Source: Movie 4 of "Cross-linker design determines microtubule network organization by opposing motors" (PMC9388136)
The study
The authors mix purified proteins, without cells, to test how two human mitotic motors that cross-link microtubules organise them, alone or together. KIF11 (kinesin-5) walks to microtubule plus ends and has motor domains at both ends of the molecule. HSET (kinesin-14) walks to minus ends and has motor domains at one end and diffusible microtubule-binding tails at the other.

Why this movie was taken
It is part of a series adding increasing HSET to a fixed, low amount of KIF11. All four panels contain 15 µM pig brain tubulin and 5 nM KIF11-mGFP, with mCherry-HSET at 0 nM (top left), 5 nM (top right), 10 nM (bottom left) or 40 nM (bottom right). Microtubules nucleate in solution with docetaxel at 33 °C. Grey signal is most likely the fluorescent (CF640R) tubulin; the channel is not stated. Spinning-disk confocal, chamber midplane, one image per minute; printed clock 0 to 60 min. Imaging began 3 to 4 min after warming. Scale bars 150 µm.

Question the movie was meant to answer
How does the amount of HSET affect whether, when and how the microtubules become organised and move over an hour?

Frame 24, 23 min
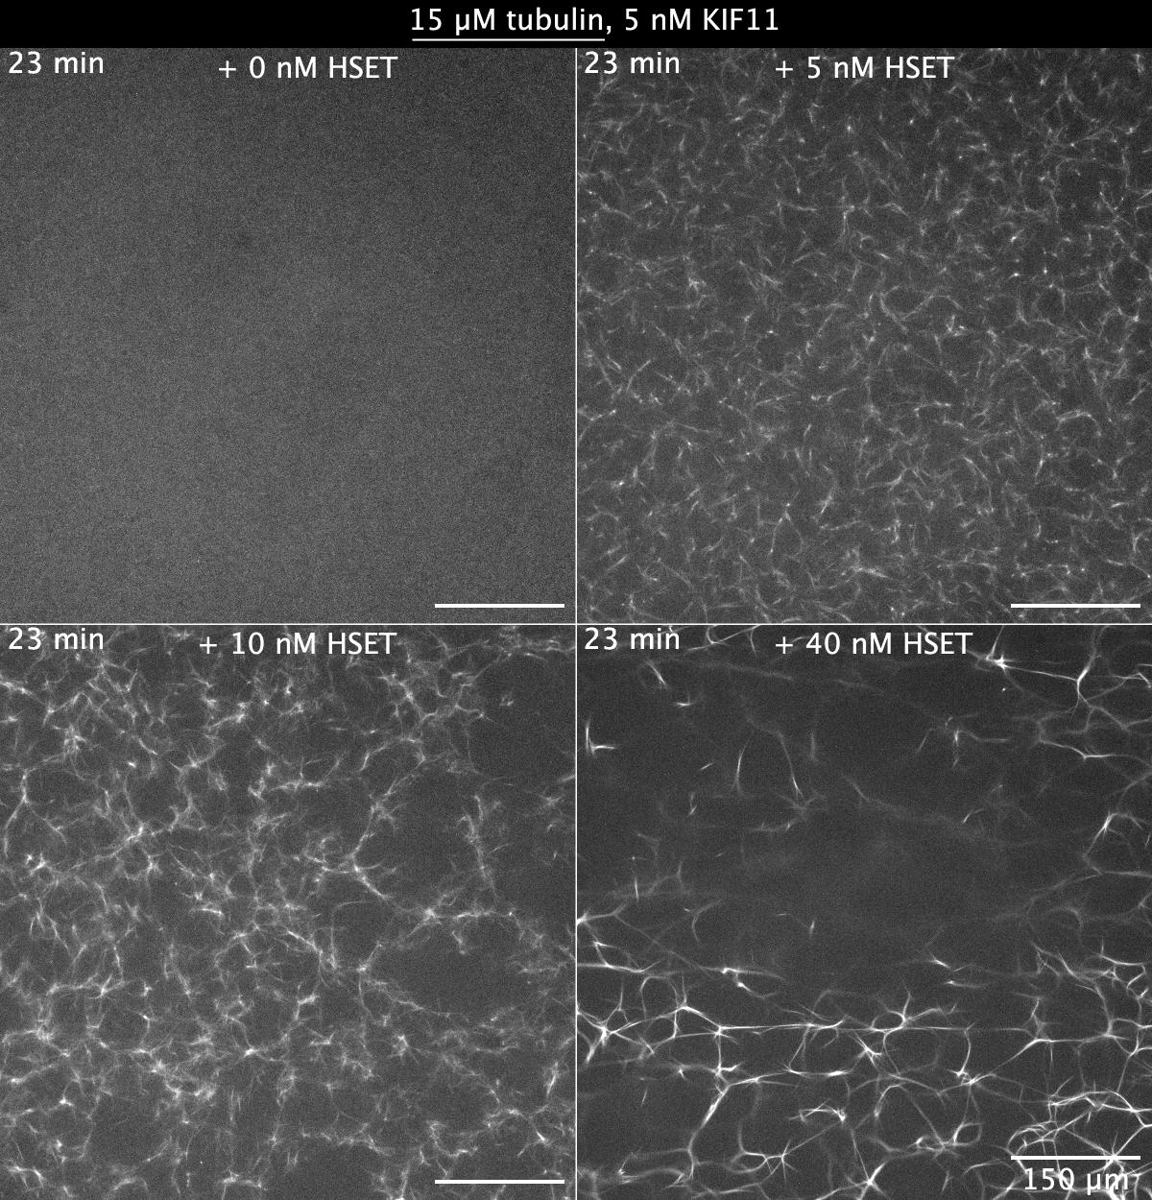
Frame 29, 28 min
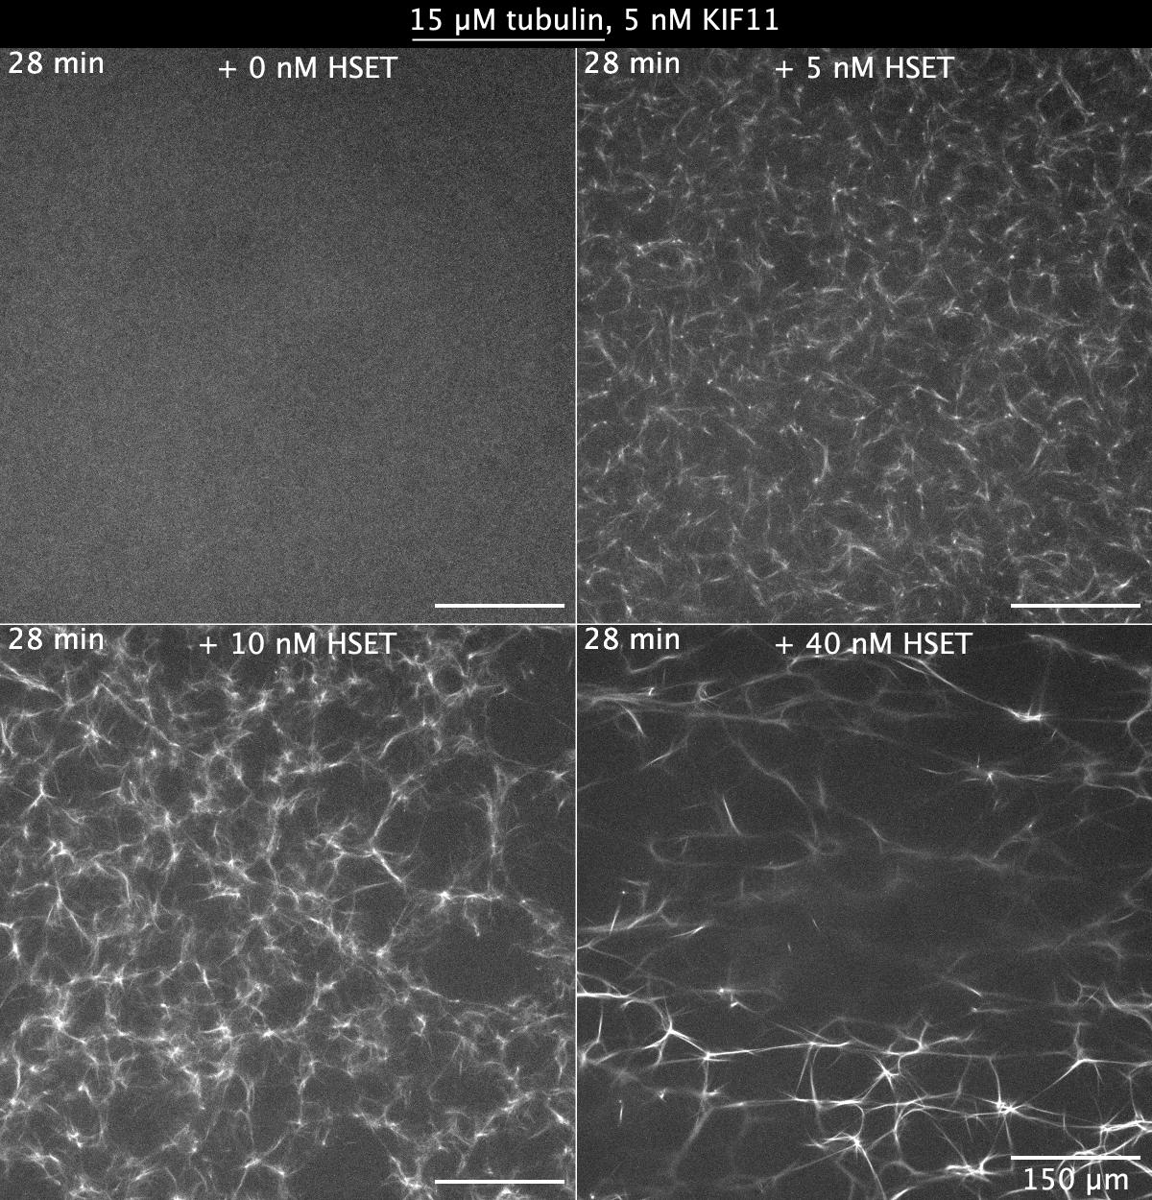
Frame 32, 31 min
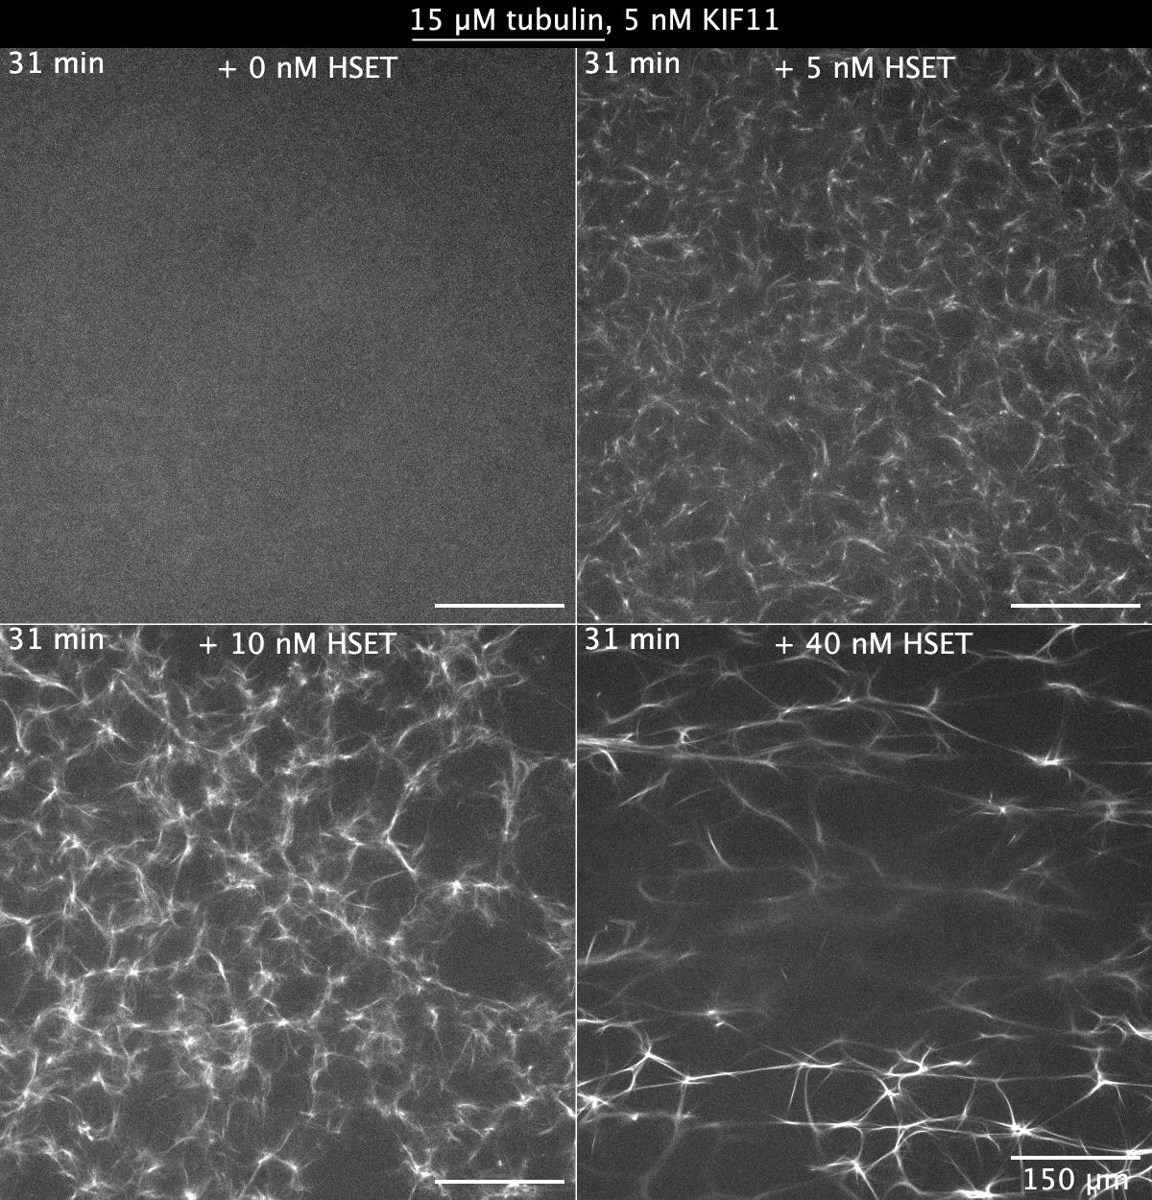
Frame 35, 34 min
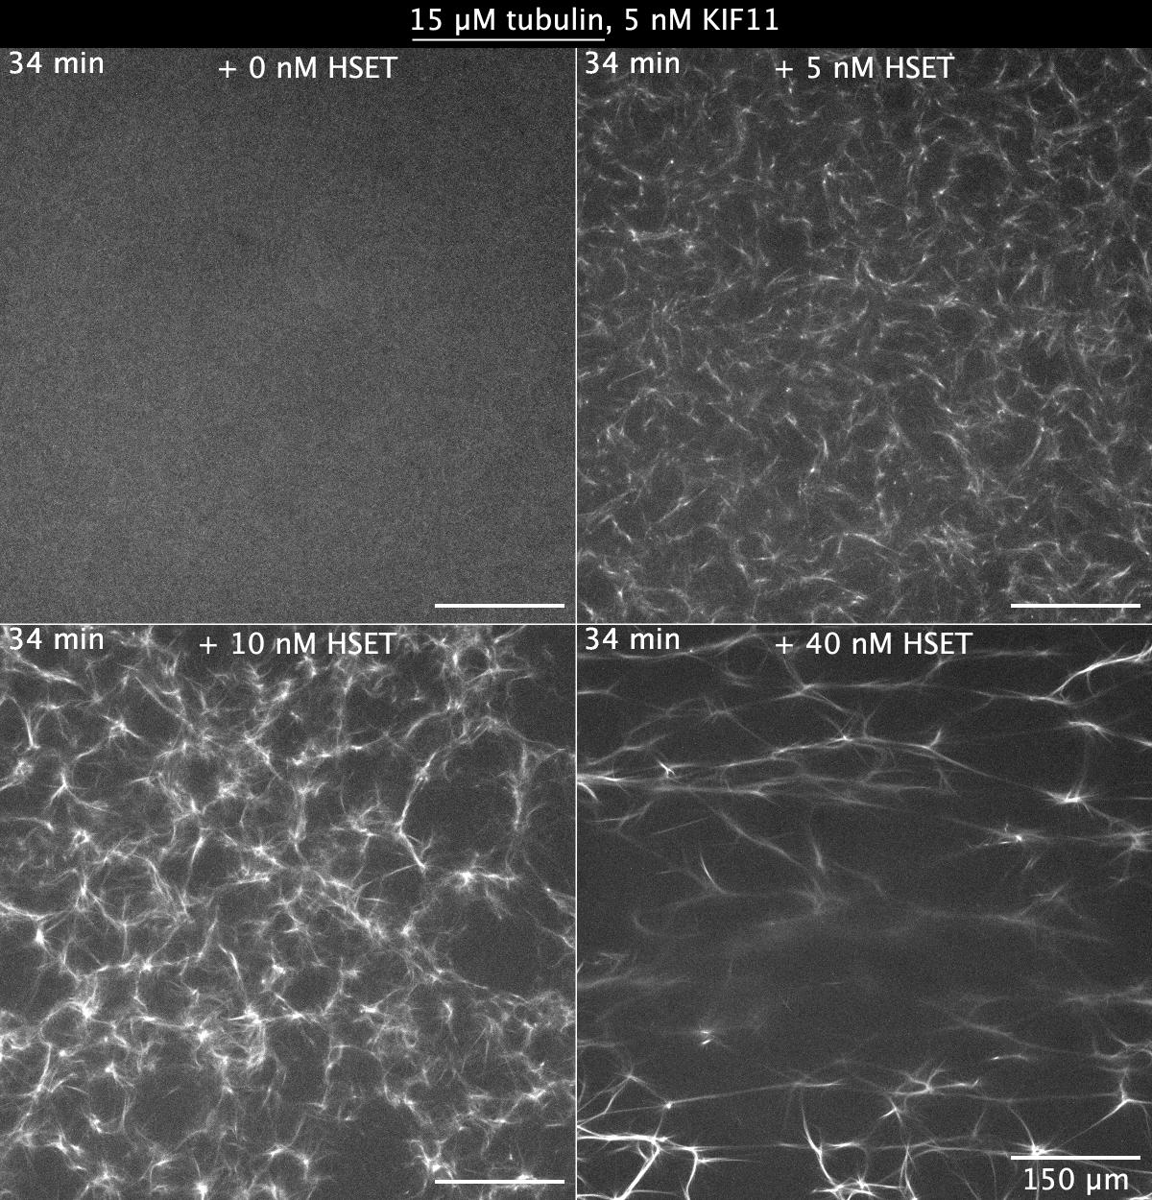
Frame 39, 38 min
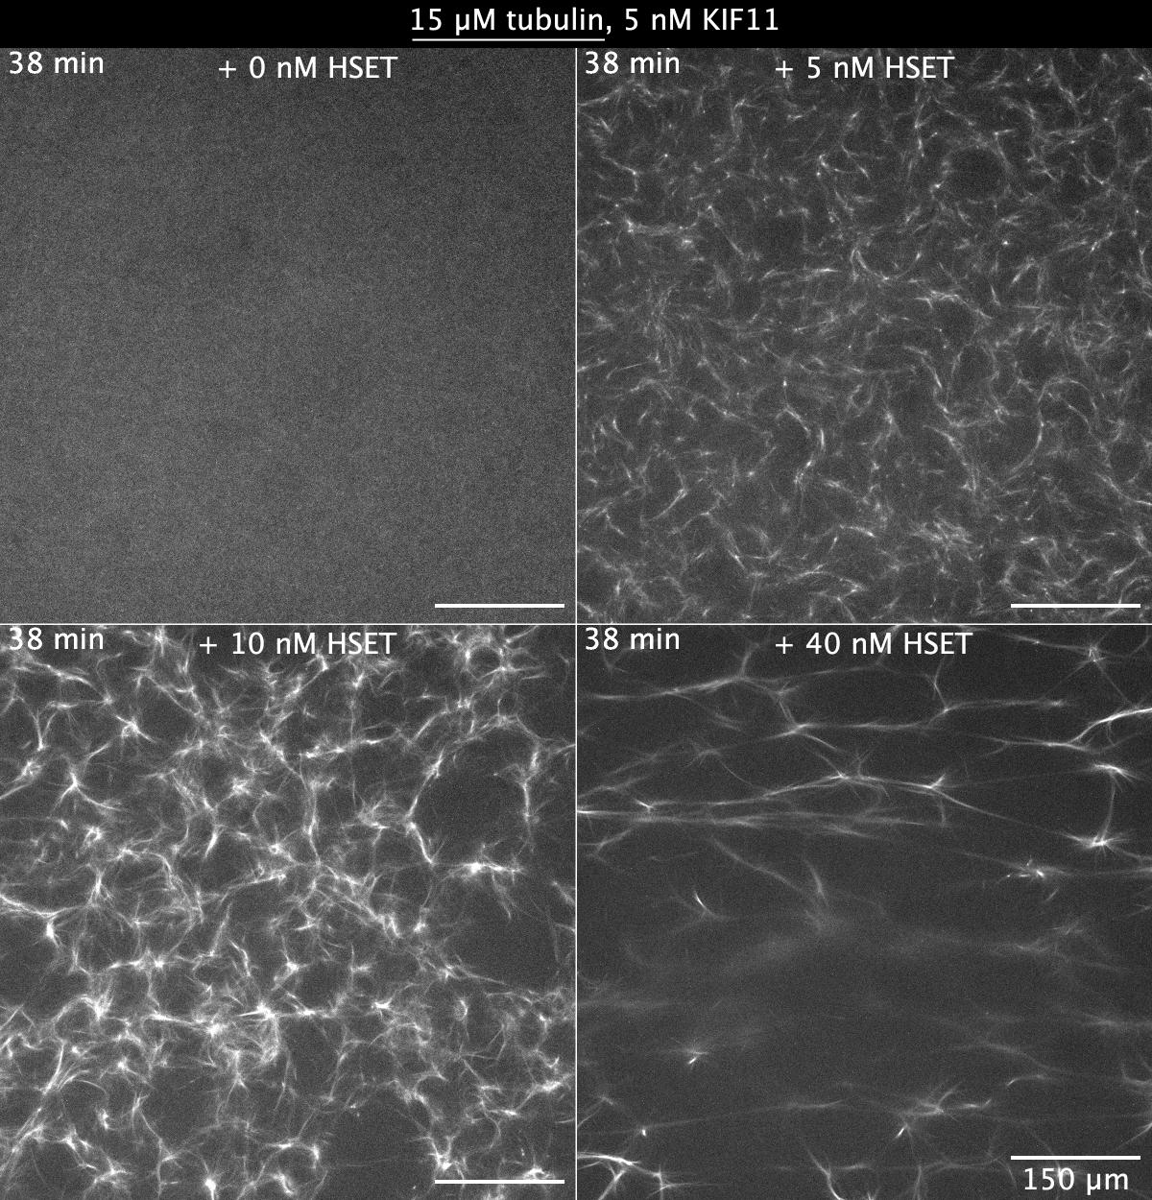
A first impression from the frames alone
The void lengthens along the stretch axis as bundles leave focus, more like tension wrinkling than extensile buckling. Frames: from about 17 min bundles in the middle blur and dim in place; the void becomes a band running along the extension axis, and hazy, ridge-like bundles are seen in it from about 25 min and persist beside sharp bundles later. Established: a thin sheet pushing outward along its filaments tends to buckle with folds across that axis, whereas a sheet under tension wrinkles with folds along the pull. Inference: if the void is a fold leaving the midplane, its orientation favours pulling from outside the field or a stretching flow over internal sliding that pushes against confinement. The notes infer out-of-plane movement but do not use its direction to separate these causes.

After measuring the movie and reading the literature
Stretched microtubule network partly drifts out of focus
In the one sample with 40 nM HSET, part of the microtubule network fades from the focal plane and some of it seems to return, while the whole view is stretched sideways; whether the network is pulled from outside or pushes itself apart was not tested, and the shape of the blurred zone cannot settle it.

The tests that would decide this, network height and recoil after cutting, do not exist in these files. What follows describes one panel with one void.

With 40 nM HSET and 5 nM KIF11, microtubules fill the view by about 15 min. The centre then dims while sharp bundles remain beside it, so this is not a whole-field focus loss. Of five features followed, one securely fades and returns; a second probably does, but was near noise in between; two fade without clear return; one never entered the void. Hazy bundles persist inside. Displacement out of the imaged plane is the best reading, though local thinning is not excluded.

Meanwhile the whole field stretches horizontally by about 3% per minute, starting near zero, until the axis turns and extension fades after about frame 39. Slight sideways shrinkage starts near frame 17. No compression along the bundles is visible while the void grows, so nothing in this view would drive buckling across them. That much favours the first reader.

The reader's own argument, the void's direction, does not decide. Its aspect ratio depends on threshold, it runs off the field, and stretch alone would about double it. Most growth is newly blurred network. The hazy ridges point the same way as the sharp bundles, so they show only alignment. One void has no wavelength.

Two of six measured panels stretch strongly: this one and Movie 3 at 100 nM HSET, which share an image axis and are both labelled contractile by the authors. The second stretches at 5-8% per minute and tears into holes spanned by strands. This suggests pulling by network elsewhere in the 5 x 7 mm chamber, but that is inference. Against it, the 10 nM panel, said to tend toward contraction, does not stretch; contractile samples in Movies 1 and 2 show none by eye; and strain alone cannot tell pulling from self-extension. The second stretched panel also stayed in focus, so stretch does not suffice to make a void. Bowing or tilting off the plane would explain the void without wrinkling.

The paper shows only the last frame of this sample (Fig. 4B iv) and mentions neither stretch nor void. Out-of-plane buckling is known for extensile microtubule gels, where blur was the measure, and for contractile actomyosin sheets. What is left is a single unreplicated case of a known kind. Z-stacks across the chamber and a cutting test would decide.

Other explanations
1. Internal KIF11-driven extension (0.25 as main in-plane driver). For: KIF11 present, aligned bundles, and extensile gels buckle out of plane (PMC9617906). Against: aster-like foci and contractile label; 3 of 3 measured panels labelled extensile by the paper (15 uM/5 nM, 35 uM/5 nM, 35 uM/40 nM HSET) stretch at no more than about 0.6 %/min.
2. Chamber filling, leakage or fluid flow (0.15). For: bulk drift is present and the axis is shared by two samples. Against: sealed chambers, near-zero strain at frames 5-7 rising later, no such stretch in the other four panels. Undecided or other, 0.1.
3. Network condenses in z and tilts or bows off the fixed plane, without wrinkling mechanics (0.5, for the void; compatible with any driver above). For: z-condensation is shown for HSET asters in Fig. 1B, one void only, it spreads into neighbouring network. Untested: no x-z view here.
4. Tear or local thinning (0.15). For: 3 of 5 tracked features fade without a secure return. Against: feature A returns, and hazy bundles persist inside the void.
5. Global focus drift or bleaching alone (below 0.05): sharp and blurred areas coexist.

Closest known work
Nearest: PMC9617906 (opened by passages). Extensile kinesin-microtubule gel in thin channels buckles out of plane; regularly spaced patches go out of focus, scored as blurriness and confirmed by confocal. Same: local blur in a microtubule gel as out-of-plane motion. Differs: pre-aligned, extensile, periodic, height measured.
PMC6018151 (opened by passages): contractile actomyosin sheets in 70-250 um chambers buckle with folds perpendicular to the boundary, wavelength about 196 um. Same: contraction can lift a sheet. Differs: actin, free edge, periodic, side views.
PMC6198040 (opened by passages): earlier HSET/KIF11 work; the passages returned do not mention stretch or focus loss.
PMC4764591 (abstract only): bulk microtubule network contraction in Xenopus extract with dynein.
Senoussi 2019 and Strubing 2020: seen only as references, not opened.
Left as new: one unreplicated case in which a mixed-motor network labelled contractile stretches uniaxially while part of it leaves focus.

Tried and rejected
Void aspect as a direction test: threshold-dependent, cut by field edges, and matched by affine stretch. Ridge orientation as fold direction: same as in-focus bundles. Fine/coarse sharpness ratio as proof of defocus: rejected, because it also falls with time in panels that stay in focus (for example 0.73 to 0.48 in the 10 nM panel), as bundles thicken; feature A's ratio (0.91 to 0.6, 0.78, then 0.62) is therefore not used. Low-sharpness field fraction (0.34 peak here; at most 0.041 in Movie 3 100 nM and 0.006 in the two others measured) separates the panels, but depends on density and contrast. Intensity conservation in the void: box intensity fell more than the field (0.99 to 0.85 versus 0.99 to 0.94 of frame 1), which fits optical sectioning but equally loss of material. Coherence of 5 nM panels in a check came from the scale bar; re-cropped 0.01-0.08; their strain fits were not re-cropped. Movie 3 100 nM fits fail during tearing (frames 12-14: -2.7 %/min from 19 windows, then none). No error bars were computed for small strains.

